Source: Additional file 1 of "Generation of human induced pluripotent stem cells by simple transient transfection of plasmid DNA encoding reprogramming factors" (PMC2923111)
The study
The authors transfect human foreskin fibroblasts with non-episomal plasmids encoding OCT4, NANOG, SOX2 and LIN28, and examine a cell line obtained this way, called iPSK3. They test its pluripotency markers, whether it carries plasmid DNA, and how it responds to differentiation protocols in culture.

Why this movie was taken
It is part of the test of a cardiac myocyte differentiation protocol. iPSK3 cells on Matrigel were given Activin A and BMP4 in RPMI/B27 medium for 5 days at 4% oxygen, then kept in RPMI/B27 at ambient oxygen. The movie is a single greyscale field that appears to be transmitted light, with no fluorescent marker, panels or labels. It has 121 frames of 696 by 520 pixels. The frame interval, scale, magnification and exact day of culture are not given for this file.

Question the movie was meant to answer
How do living iPSK3-derived cells behave after this protocol; is there any movement in the field, and if so, where and with what timing?

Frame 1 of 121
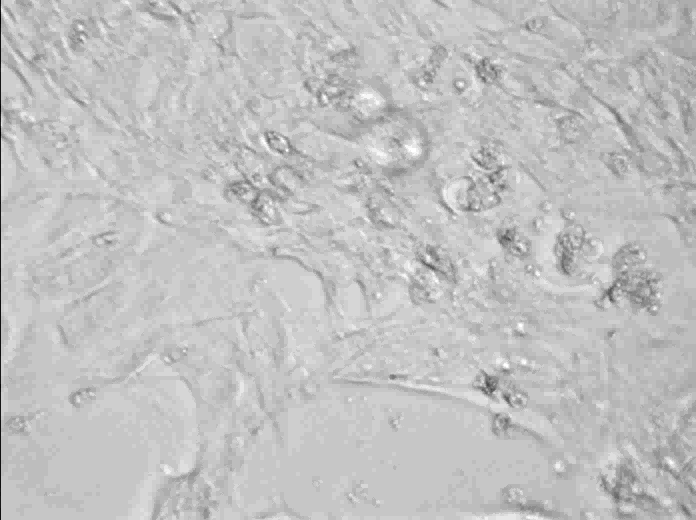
This culture is a mixed sheet of cells descended from reprogrammed human fibroblasts, pushed toward heart muscle. In other pluripotent lines, Activin A (Nodal-type SMAD2/3 signalling) and BMP4 (SMAD1/5) drive cells into mesendoderm and then cardiac mesoderm, and some progeny assemble sarcomeres and become cardiomyocytes. In such cells a spontaneous depolarisation admits calcium, the sarcoplasmic reticulum releases more, and myosin shortens the sarcomeres until calcium is pumped away. Gap junctions spread the impulse, so coupled cells twitch together and pull passive neighbours with them. The movie tests whether any iPSK3 derivatives do this: rhythmic, repeated, local shortening would point to cardiomyocytes, whereas slow drift would suggest crawling.

For now the tissue looks heterogeneous. Elongated, roughly aligned cells form a dense layer across the upper field, while thin, spread cells border smooth areas below that appear bare or very thinly covered, with taut-looking edges suggesting tension. Granular, rounded clusters sit on or in the layer, probably dying cells and debris, common after this protocol's serum-free induction; some could be compact living aggregates. Without a marker, and with contrast coming only from thickness and refraction, shape cannot identify cardiomyocytes, and one frame cannot show contraction.

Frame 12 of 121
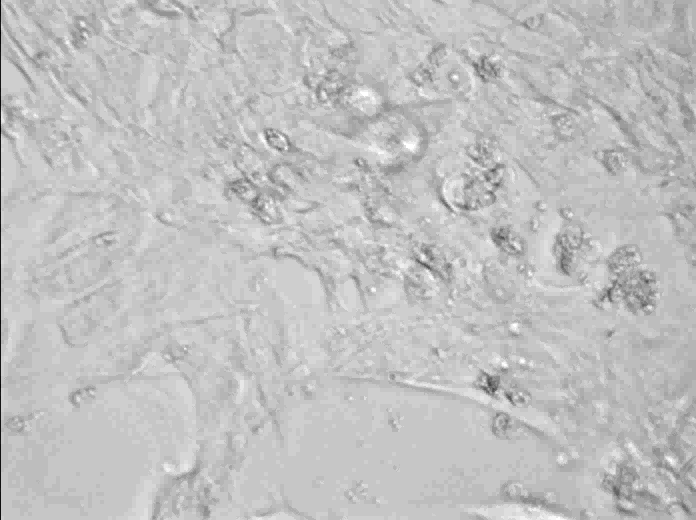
After holding still through frame 11, part of the cell layer moves abruptly by frame 12, the first sign that some cells are actively shortening. The small round cell near the paired bright bodies, the dark-edged granular cells and the small bright bodies along the bare area all jump toward the middle of the layer, while the granular cells to the left hardly move. The tissue between these left cells and the dark-edged cells thereby shortens by about 3% in one frame. A rounded cell beneath the taut strand stays put on the substrate, which rules out a stage shift, and the suddenness after stillness argues against crawling. The small round cell also gains a clearer outline, perhaps because the sheet tilts or thickens as it is pulled.

The likely cause is a calcium-triggered twitch of sarcomere-bearing cells, probably within the tissue that shortens, with many other cells and clusters carried passively. One displacement is not a rhythm: recoil and repetition at the same place would be needed to call it beating.

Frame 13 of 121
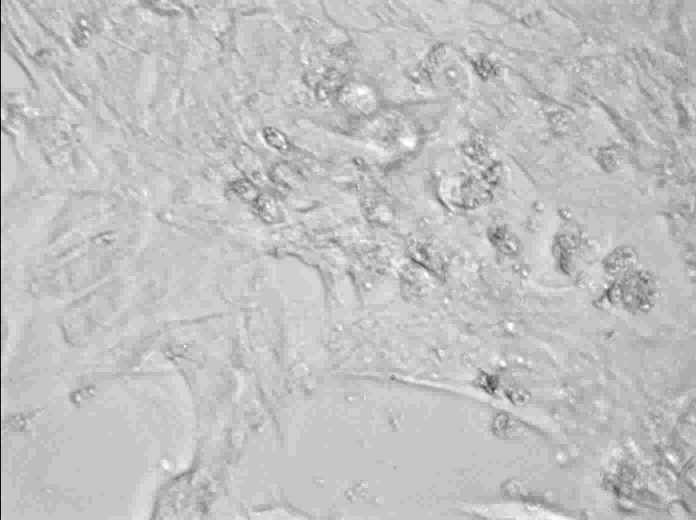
The active part of the sheet is still shortening, and the site of shortening is now clearer. The dark-edged cells, the small bright body below them and the small round cell keep moving toward the middle of the layer, while the granular cells to the left stay nearly in place. The tissue between, just above the scalloped edge of the bare patch, is now about 5% shorter and is beginning to wrinkle. Around the paired bright bodies and the ring-shaped cluster, neighbouring cells travel together with almost no change in spacing, so that region is mostly being towed.

The pull does not simply fade with distance. Elongated cells beyond the ring-shaped cluster move farther than the cluster itself, while the large granular clusters near the margin hardly follow, so they are probably held by firmer or separate anchorage.

The rounded dark rim beside the larger bright body becomes a straighter oblique band, so this thick body probably tilts or folds as it is pulled. Probably myosin is still shortening sarcomeres while calcium stays high; relaxation and a repeat remain to be shown.

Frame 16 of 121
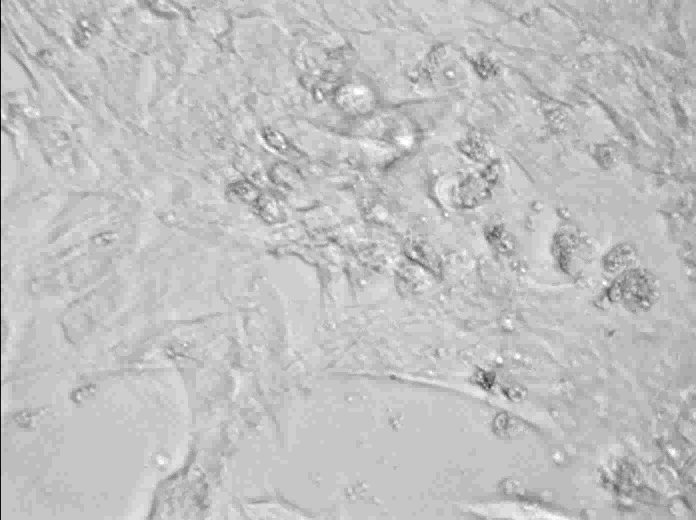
The contraction is reaching its peak: the tissue is still drawn toward the middle of the layer through frame 15, then nearly stops by frame 16, with no general recoil yet. The ring-shaped cluster and the dark-edged granular cells cover most of their distance in the first two steps. The granular cells to the left not only resist but creep slightly the opposite way, toward the dark-edged cells. Tissue between the two is thus closing from both sides: it is about 8% shorter and visibly bunched and wrinkled, as expected if cells within it are shortening.

The pull now reaches the bare area. The dark cell on the taut strand, having first slipped slightly the other way, follows late, and the strand's tapered end is drawn in as well, while a rounded cell beneath the strand stays fixed to the substrate. The strand is therefore probably dragged by the sheet rather than anchored at its tip.

A fast start that slows to a plateau fits a muscle twitch in which cross-bridge force comes to balance the elastic resistance of the matrix and neighbours. A single non-muscle actomyosin contraction is not excluded; relaxation and repetition would separate them.

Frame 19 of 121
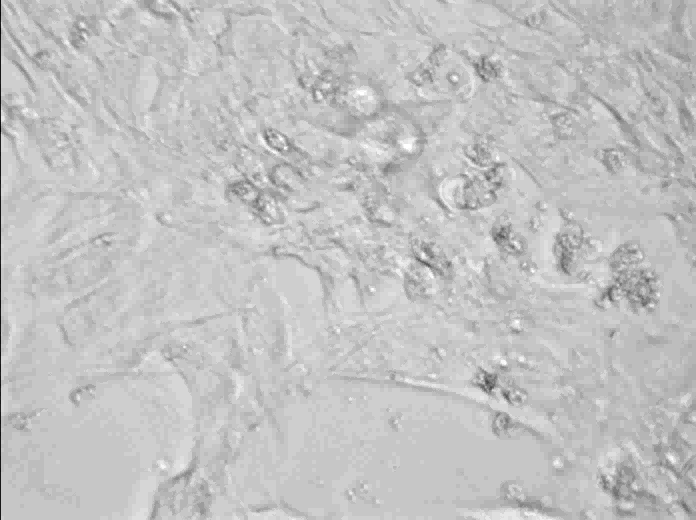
The contracted tissue is now relaxing, supplying the recoil that had been missing. The dark-edged granular cells and the small bright body below them begin sliding away from the middle of the layer by frame 17. The ring-shaped cluster, the paired bright bodies and the small round cell are on their way back by frame 18, and by frame 19 most of the sheet is about halfway home. The granular cluster beside the upper bright body is the exception: it is still being drawn in until about frame 18, and only then turns back. The compressed tissue above the bare patch lengthens again, recovering more than half of its shortening, and its wrinkles smooth out.

Probably calcium is being pumped back into the sarcoplasmic reticulum and out of the cells, so cross-bridges detach and the stretched matrix and neighbours pull the sheet back. A brief pull, plateau and return favour a muscle twitch over crawling or sustained non-muscle contraction. The late cluster may sit on slower-relaxing cells or softer tissue. Whether the movement repeats is still open.

The small round cell keeps a sharper outline than at rest, consistent with tissue that is still partly pulled and tilted.

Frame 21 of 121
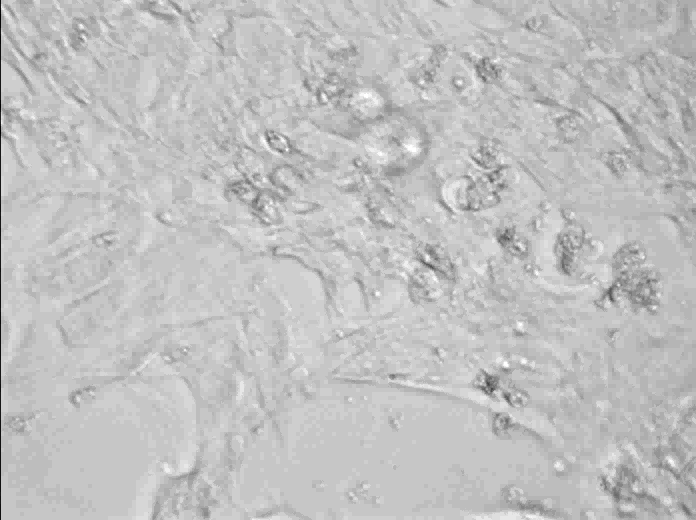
The contracted tissue is finishing its relaxation. The sheet keeps sliding outward, mostly by frame 20, with only a small further shift by frame 21. The small bright body below the dark-edged cells, the late granular cluster beside the upper bright body, the small round cell and the paired bright bodies travel farthest; the dark-edged cells and the ring-shaped cluster have less left to recover. The dark cell on the strand and the strand's tapered end return too, while the granular cells to the left and the large clusters near the margin move little. The tissue above the bare patch is within about 1% of its resting length, and the dark rim beside the larger bright body has regained its rounded form.

A return that slows as it ends fits elastic recoil: probably few force-bearing cross-bridges remain, and the stretched matrix and neighbours release their last tension. Pull, plateau and return have taken roughly ten frames, consistent with one cardiomyocyte-like twitch, but without the frame interval its true speed is unknown. A rest followed by the same movement in the same place would establish beating.

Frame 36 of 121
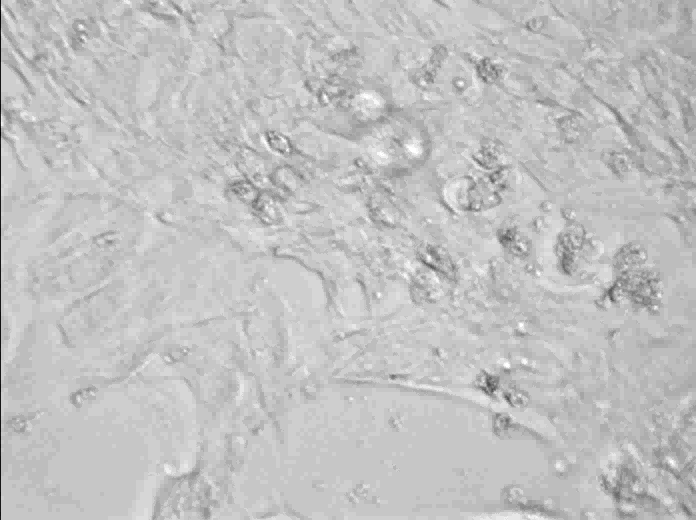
The contractile tissue is now at rest. Around the paired bright bodies, the small round cell, the ring-shaped cluster and the dark-edged granular cells hold their positions from about frame 21 to frame 36, with at most a trace of outward settling at the start. The crisper detail in some cell outlines is probably image refresh, since the cells do not move with it.

This pause is longer than the roughly ten-frame pull and return, so the sheet spends more time relaxed than shortened. Lasting stillness also argues against crawling, which would have carried the clusters on, and against sustained non-muscle tension, which would have held them displaced.

If these are cardiomyocytes, calcium is probably low and few cross-bridges are attached. In other immature cardiomyocytes, pacemaker currents and spontaneous calcium release slowly bring the membrane back to threshold during such a pause, but nothing here shows that directly. Repetition has still not been seen.

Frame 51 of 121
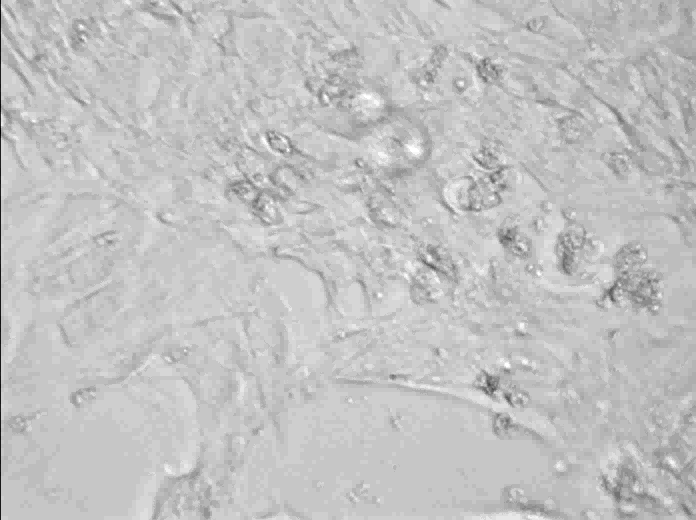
The contractile tissue stays at rest, and no second twitch occurs in this interval. The small round cell, the paired bright bodies, the ring-shaped cluster, the dark-edged granular cells and the taut strand by the bare area all hold their positions from frame 36 to frame 51. The slight changes in fine detail among the thin, spread cells are no larger than image refresh.

The pause has now lasted about 30 frames, roughly three times as long as the pull and return, so a twitch of similar length is unlikely to have been missed. If these are cardiomyocytes, their membrane has probably not yet reached threshold, either because pacemaker depolarisation is slow or because firing is irregular, as is common in immature cultures. The sheet settling at one stable length also suggests that the earlier shortening was fully reversible and left no lasting crawl or remodelling. A single isolated contraction remains possible, so rhythm is still unproven.

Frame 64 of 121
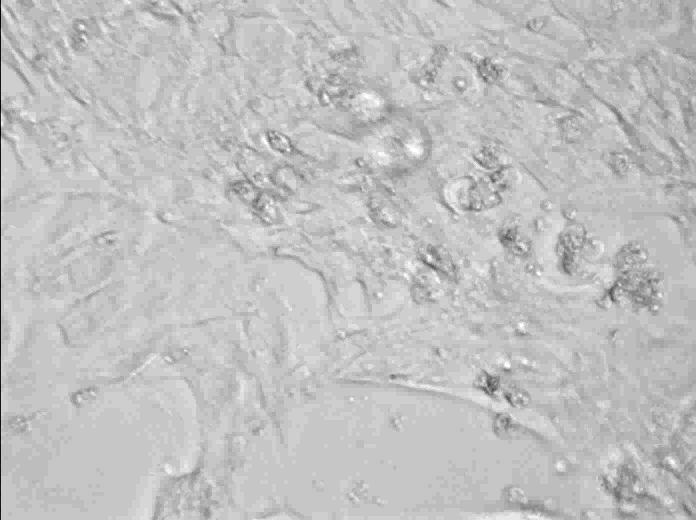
The contractile tissue is still at rest, and no second twitch has begun. From frame 51 to frame 64 the small round cell, the paired bright bodies, the ring-shaped cluster, the dark-edged granular cells and the dark cell on the taut strand all keep their places. The faint changes in texture among the thin cells come without displacement and look like image refresh.

Rest has now lasted about 43 frames, and more than 50 frames have passed since the first pull began, so any regular rhythm here must have a longer period than that. If these are cardiomyocytes, they probably spend most of each cycle relaxed with low calcium, waiting for a slow or irregular pacemaker. Slow firing would still be compatible with a brief twitch, because shortening time depends on calcium release and removal, while the pause depends on how soon the membrane next reaches threshold. A lone contraction remains equally possible until the movement recurs.

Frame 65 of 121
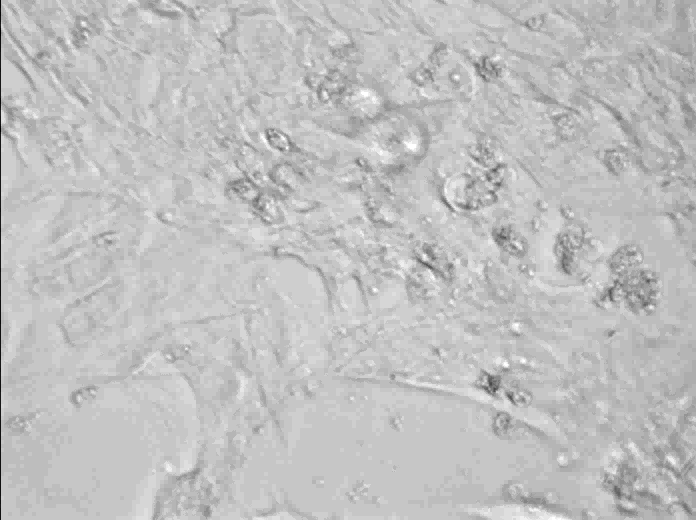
The contractile tissue is shortening again, so the earlier twitch was not a lone event. After the long rest, the small round cell, the dark-edged granular cells and the small bright bodies along the bare area jump toward the middle of the layer within one frame. The ring-shaped cluster and the paired bright bodies follow by smaller steps. The granular cells to the left barely move, so the tissue between them and the dark-edged cells is again shortened, by about 2% already. The dark cell on the taut strand slips slightly the opposite way, as at the start of the first pull.

The same region moving in the same direction suggests that the same cells have fired again, probably as the membrane reached threshold and released calcium onto their sarcomeres, with attached cells and clusters carried passively. Abrupt onset from rest again argues against crawling. The two onsets lie about 53 frames apart, which supports slow spontaneous beating, but one interval cannot show regularity, and this pull has yet to relax.

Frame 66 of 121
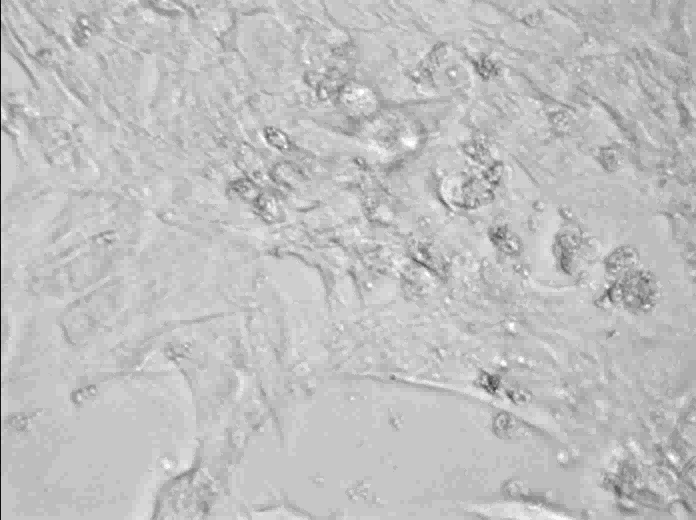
The contractile tissue keeps shortening, and this second pull builds the way the first did. The dark-edged cells and the small bright body below them take another large step toward the middle of the layer, the small round cell and the paired bright bodies continue, and the ring-shaped cluster is drawn in by less. The granular cells to the left hold nearly still, so the tissue between them and the dark-edged cells, above the bare patch, is now about 5% shorter. The pull again reaches well beyond the ring-shaped cluster, yet the large granular clusters near the margin scarcely follow, probably because their anchorage is firmer or separate.

The rounded dark rim beside the larger bright body again straightens into an oblique band. Because this change recurs with the pull, real tilting or folding of that thick body is more likely than image refresh, although its neighbours keep almost the same spacing, so it is probably towed rather than contracting itself.

Probably calcium is still high and cross-bridges are still forming, with elastic resistance not yet balancing the force. Plateau and recoil have still to follow.

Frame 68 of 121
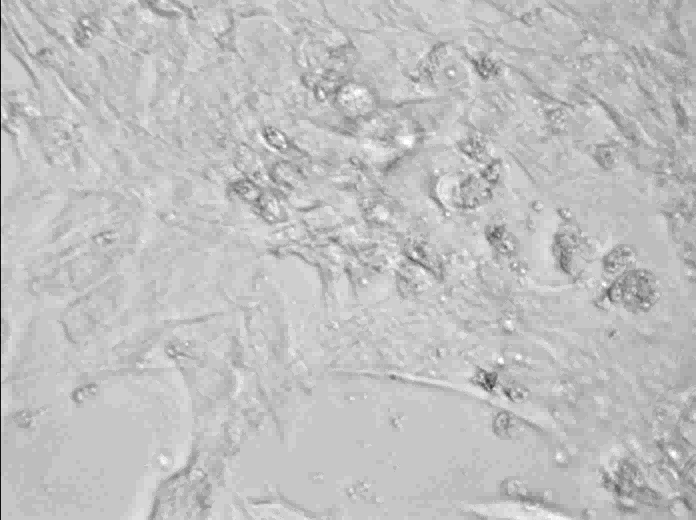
The second contraction is slowing toward its peak. The ring-shaped cluster and the dark-edged granular cells take their larger step by frame 67 and a smaller further one by frame 68. The granular cells to the left again edge slightly toward the dark-edged cells, and the tissue between them is about 9% shorter and bunched into the same wrinkles as at the first peak. The dark cell on the taut strand now moves inward at both steps, later than the sheet above it, and the strand's tapered end is drawn in too, so the strand is probably loaded late through passive tissue.

The pull thus repeats the first one's direction, site of shortening, late capture of the strand and early slowing. The same contractile cells probably act against the same elastic attachments, with cross-bridge force now approaching that resistance. This reproducibility supports a stereotyped twitch and makes two unrelated tugs by non-muscle actomyosin less likely. Recoil has not begun.

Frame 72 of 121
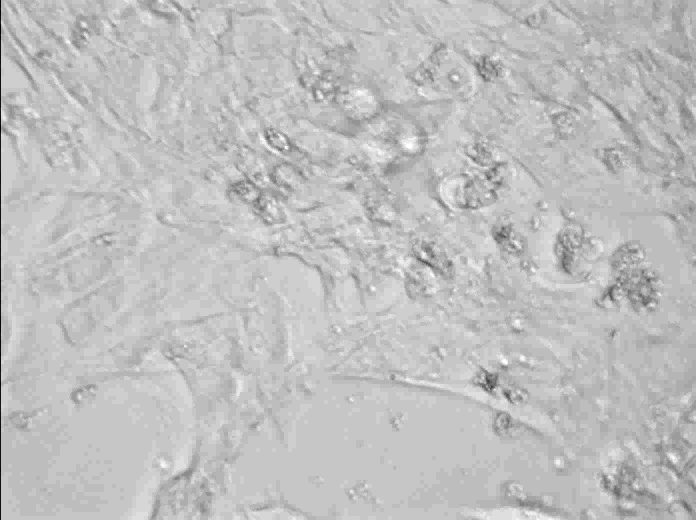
The contractile tissue passes its peak and relaxes, giving the second pull the recoil that completes a twitch. Most of the sheet holds near its drawn-in position until about frame 70. The dark-edged granular cells and the small bright body below them begin sliding outward at frames 70 to 71 and lead by less than a frame; the ring-shaped cluster, the paired bright bodies and the small round cell are also moving by frame 71 and clearly so by frame 72. The granular cluster beside the upper bright body again lags, reaching its peak only at about frame 71. By frame 72 the tissue above the bare patch has recovered about half of its shortening.

This is the same order of release as in the first twitch, and the stages come about 53 frames after their earlier counterparts, matching the interval between onsets. Such similar timing suggests the same cells are repeating one stereotyped cycle, probably with calcium being removed and stretched neighbours pulling back. The dark-edged cells lie right beside the shortening tissue, so they may simply feel its relaxation first. Two cycles support spontaneous beating, but still give only one interval.

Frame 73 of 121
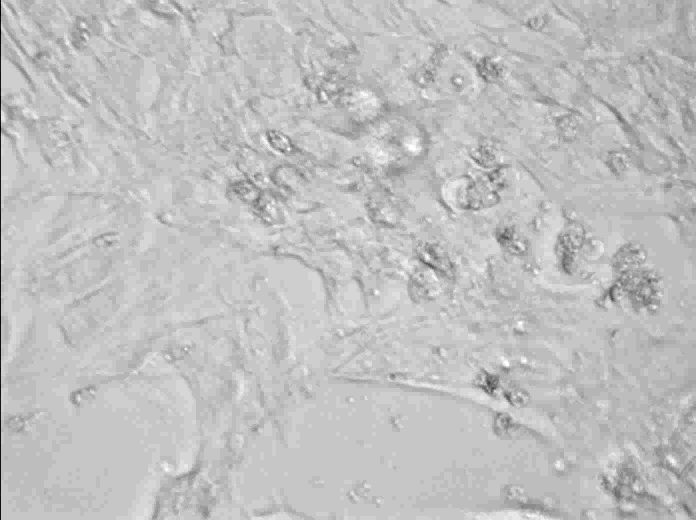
The contracted tissue is in the fast part of its second recoil. By frame 73 the small round cell, the paired bright bodies and the dark-edged granular cells slide clearly outward, with the ring-shaped cluster following by a somewhat smaller step. The late granular cluster beside the upper bright body now catches up with one of its largest steps. The dark cell on the taut strand moves back less, as expected of tissue loaded passively at the edge. The granular cells to the left stay fixed, and the oblique dark band shortens as the rim rounds again.

The bright-edged oval cell near those fixed cells also shifts outward. Since it relaxes the same way as the bright bodies, the bright bodies are probably carried along with a wide stretch of sheet and do not mark the centre of force.

Cross-bridges are probably detaching as calcium falls, letting stretched matrix and neighbours restore resting length. This phase matches the first recoil near frame 20, again about 53 frames earlier.

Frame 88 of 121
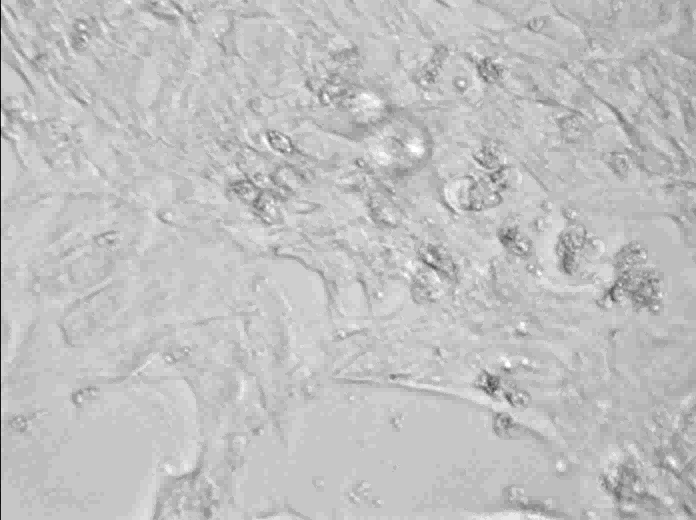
The contractile tissue completes its second relaxation and returns to rest, closing a second full cycle of pull, plateau and return. The small round cell, the paired bright bodies and the ring-shaped cluster slide a last short way down and outward, mostly by frame 75 with at most a trace more by frame 78, then hold still through frame 88. The rim beside the larger bright body is fully rounded again, while the granular cells to the left and the strand by the bare area keep their places.

The slowing finish again fits elastic recoil, probably with calcium low and few cross-bridges left to resist the stretched matrix and neighbours. The active phase again lasted only about ten frames, so twitch length looks reproducible.

If these are cardiomyocytes with a steady slow pacemaker, the next pull should begin near frame 118. A clearly earlier or absent pull would point to irregular firing.

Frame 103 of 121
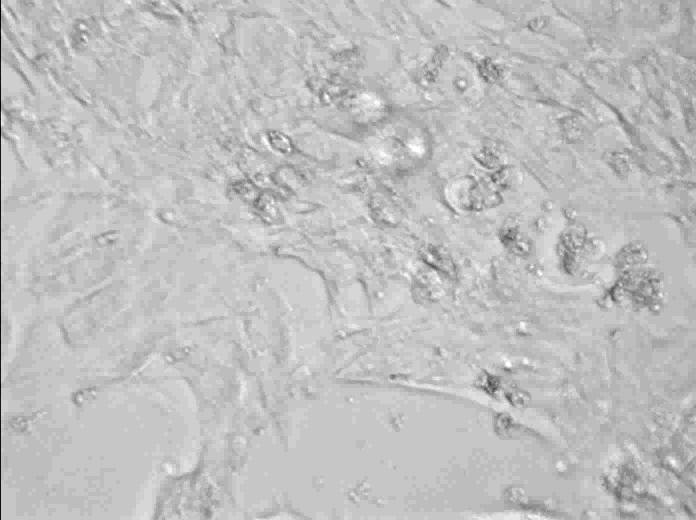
The contractile tissue stays at rest, with no early third twitch. The small round cell, the paired bright bodies, the ring-shaped cluster and the dark cell on the taut strand hold their places from frame 88 to frame 103, and the slight texture changes in the thin cells come without displacement.

This is what a slow, steady pacemaker predicts: only about 38 frames have passed since the second onset, against roughly 53 between the first two. It argues against early, irregular firing so far, but cannot yet confirm the rhythm.

No other part of the sheet twitches on its own during the pause either, so this field shows no sign of a second, independently timed beating group. The contractile cells are probably one electrically coupled cluster, or are driven by one pacemaker site, with calcium low between beats; neighbouring cells seem to move only when pulled. Weak shortening beneath the visible layer could still be missed.

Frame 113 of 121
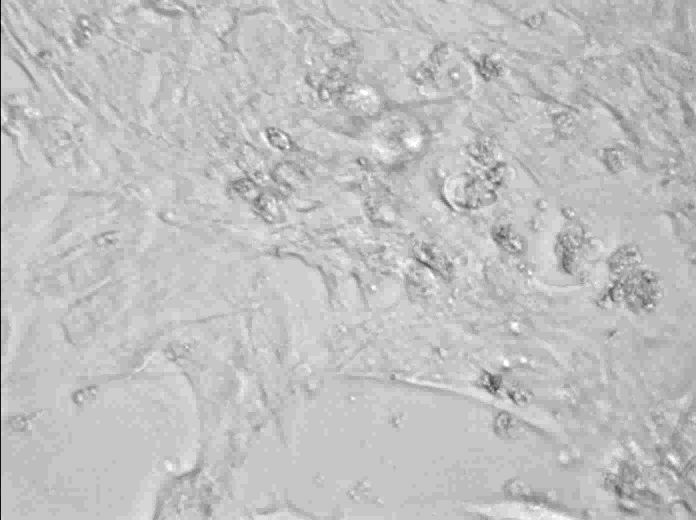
The contractile tissue has fired a third time, so it is now repeating one movement in one place, the best evidence yet for spontaneous beating. It stays at rest through frame 111, makes a first small inward step at frame 112, and by frame 113 the small round cell, the dark-edged granular cells and the small bright bodies along the bare area are drawn strongly toward the middle of the layer, with the paired bright bodies and the ring-shaped cluster following. The granular cells to the left barely move, so the tissue between is about 4% shorter, and the dark cell on the taut strand again slips slightly the opposite way first. The dark rim is again becoming an oblique band, supporting real tilting there.

This onset comes about 48 frames after the second, against about 53 between the first two, and so about five or six frames before a strictly steady rhythm would predict. In other iPSC-derived cardiac clusters beat intervals also vary, though on average by only about 3% (PMC6773847), so this difference is larger than typical. It would suit a pacemaker whose membrane reaches threshold at uneven times, probably triggering calcium release in the same coupled cells. This third pull has not yet recoiled.

